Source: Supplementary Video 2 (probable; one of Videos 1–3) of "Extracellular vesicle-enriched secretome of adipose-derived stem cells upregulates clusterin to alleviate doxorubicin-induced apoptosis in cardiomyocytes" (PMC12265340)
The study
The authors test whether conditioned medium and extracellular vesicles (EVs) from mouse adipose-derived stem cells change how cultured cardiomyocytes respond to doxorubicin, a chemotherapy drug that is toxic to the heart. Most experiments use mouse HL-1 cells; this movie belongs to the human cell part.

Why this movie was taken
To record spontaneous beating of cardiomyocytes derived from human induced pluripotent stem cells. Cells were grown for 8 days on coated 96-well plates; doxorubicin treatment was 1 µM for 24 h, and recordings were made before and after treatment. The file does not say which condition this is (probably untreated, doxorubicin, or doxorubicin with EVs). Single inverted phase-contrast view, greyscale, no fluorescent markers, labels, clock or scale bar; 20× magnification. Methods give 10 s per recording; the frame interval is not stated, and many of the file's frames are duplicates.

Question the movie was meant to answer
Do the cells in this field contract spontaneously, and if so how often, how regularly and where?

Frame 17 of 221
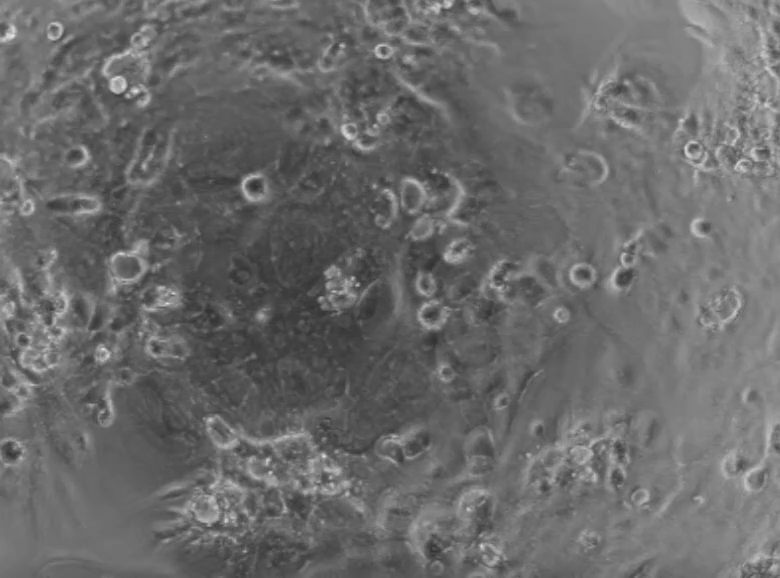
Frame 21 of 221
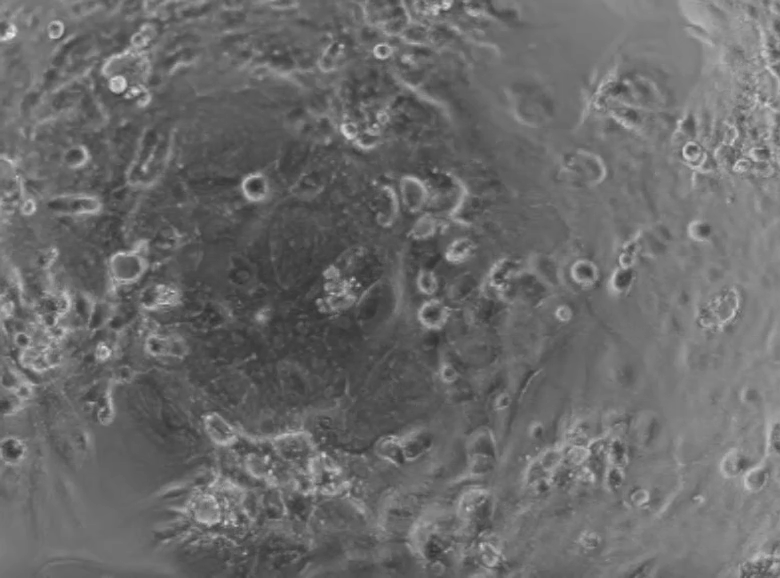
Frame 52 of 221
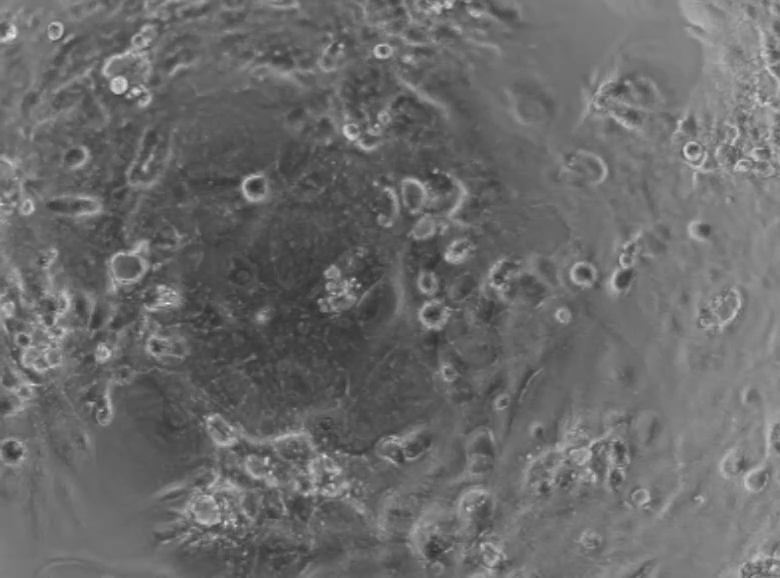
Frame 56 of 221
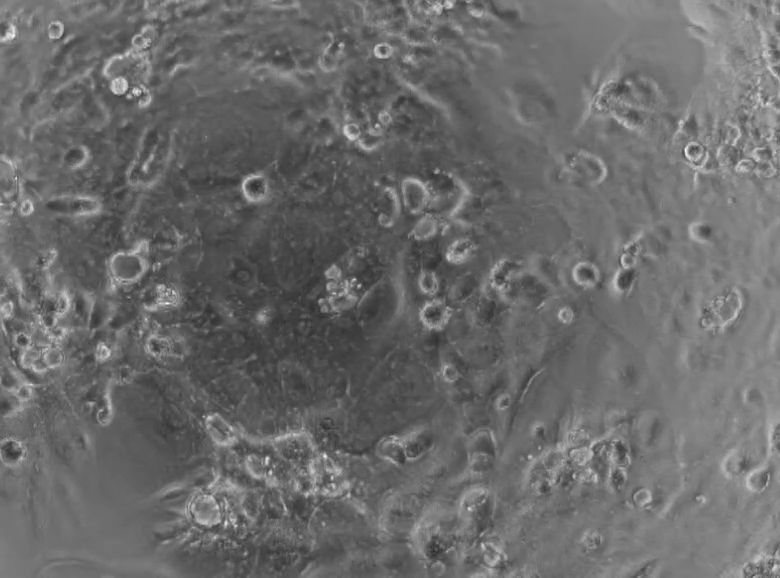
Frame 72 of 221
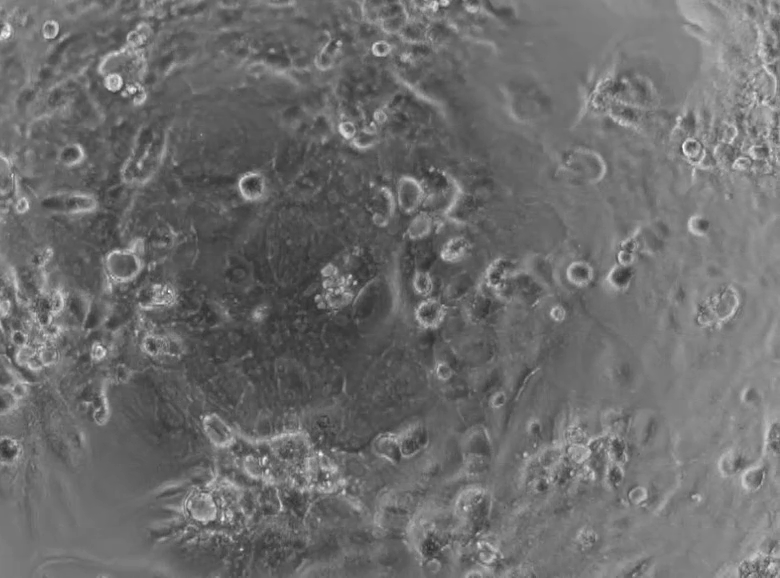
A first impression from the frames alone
Each beat is a two-step exchange: some sites shorten and release, then the smooth stretch becomes shorter than at rest. Seen in frames: at 17, 72, 110, 166 and 206 the clump, sheet centre and far cluster draw in and the smooth stretch lengthens. At 21, 75, 114, 171 and 210 the movement reverses past the resting place. Established knowledge: conduction in well-coupled sheets is too fast to explain a lag of several frames. Inference: regions with different twitch kinetics may be mechanically coupled, so slow thin cells are pre-stretched by fast ones, which could itself raise their force. Alternatives are very poor coupling, delayed activation, or elastic rebound of the gel or layer. A displacement average over the field would cancel or double-count these two movements and could misreport beat amplitude or rate.

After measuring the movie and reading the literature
Heart cell patches trade stretch within each beat
In one field of human heart muscle cells, dense patches pull in first and stretch a smooth area between them, and that smooth area then becomes shorter than at rest; multi-step beating of this kind is already known for these cells on hard plastic.

What is untested comes first: why this happens. No calcium, voltage or force was recorded, and pictures come too slowly to order events. The effect is also absent from both companion movies.

The movement itself is real in this one field. The file holds 50 distinct pictures among 221 frames, with a freeze and a stage jump near 55-72, so the reported lag is a single picture interval. In signed area change, clump, centre and upper-right cluster shrink by about 4-6% at frames 17, 72, 110, 166 and 206 while the smooth stretch expands by about 3-4%; one picture later the smooth stretch is about 2% smaller than at rest. Rest pictures scatter by under 0.2%. The early and late patterns each repeat between these strong beats, yet do not resemble each other.

The counts narrow the title. Late shortening appears in 12 of 12 beats, but the preceding stretch in only 6; four beats lack it and two have no early picture. The clump goes over 1% past rest in 4 of 12 beats, never in those with the strong stretch, so the two-way exchange is pieced together across beats. By a second tracking method one of the two smooth patches shows no clear early stretch.

An artificial one-phase movement gives no reversal, and comparing rest with rest gives almost none. Above 1% strain, 16% of the field reverses in the strong beats and 6% in later-sampled ones. In the companion movies essentially nothing reverses, although the main pattern shrunk to their amplitude would be detected. With one field per file and no labels, no treatment effect can be claimed.

The best account, at about 70%, is a tug-of-war between neighbours of unequal strength and timing. Delayed activation remains possible, since a patch beside the gap is slightly stretched first and shortens late. Passive recoil is less likely: the short state spans two pictures in four beats, but in the others only one.

The source paper counts beats by eye and plots only rate; its supplement adds no analysis of the movies. The kind of behaviour is known: PMC9299844 showed multiphasic, beat-constant contraction in such sheets on plastic, with near-identical action potentials, and modelled mutual shortening and stretching. What remains new is a signed strain view of one field, a caution for whole-field movement measures rather than a new principle.

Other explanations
(1) Delayed activation or poor coupling of some regions, about 20%. For: the gap-edge patch is slightly stretched first (+0.6 at 72, +0.9 at 128) and reaches about -6% later (93, 149, 191). Against: conduction of 0.19-0.23 m/s in a comparable sheet crosses this field in a few ms, though it was not measured here. Weak early force would look the same; frame rate cannot separate them.
(2) Passive elastic rebound, about 6%. Against: an overdamped adherent layer should return to rest, not past it (inference), and the short state spans two consecutive images in 4 of 12 beats (1/4, 93/97, 132/136, 191/193). In the other beats it is caught in one image only, so this evidence is moderate. My earlier claim of a quarter-cycle hold is withdrawn: the folded phase is jittery (191 and 210 fall at the same phase with different clump strain).
(3) Tracking, codec, drift or stage artefact, about 3%. Against: rest null, synthetic control and a second tracking method. Out-of-plane motion could bias absolute strain.
(4) Pull from outside the field, about 1%; possible at edges.

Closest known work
NEAREST: PMC9299844 (opened; J Physiol 2021). Same: hiPSC cardiomyocytes on plastic including 96-well plates; multiphasic contraction varying over about 100 µm, constant beat to beat, near-identical action potentials; absent on hydrogel, in detached sheets and single cells; model of mutual shortening and lengthening. Differs: their motion measure is pixel-intensity movement, not signed strain, so lengthening and shortening past rest are modelled rather than mapped in the passages read; no doxorubicin. Left as new: a signed strain map of one field.
PMC7511828 (opened): motion vectors with field potentials; mechanical order differs from electrical order; suggests a passively stretched central region. No overshoot strain in the passages read.
PMC10716988 (not opened, abstract opening): early shortening then rebound stretch in dyssynchronous ventricles, from electrical delay.
PMC13574337 (not opened, abstract opening): sarcomere heterogeneity in stem-cell cardiomyocytes on gels of different stiffness.

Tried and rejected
One rest image for all frames left about 0.7 px residual before the jump, so early beats use their own rest image. Image 80 as stand-in for a lost beat image was rejected; its row in a check is unused. One combined run returned nothing and was redone smaller. Single fading pattern: rejected for the strong beats. Equivalent-time folding was kept only as illustration because phases jitter, and the held-for-a-quarter-cycle claim was dropped. 'Companions merely too weak to show it' was rejected by the amplitude-matched control. Claim that every beat shows both steps: narrowed to 6 of 12. Literature searches on doxorubicin with multiphasic motion and on neighbour stretch gave nothing closer.

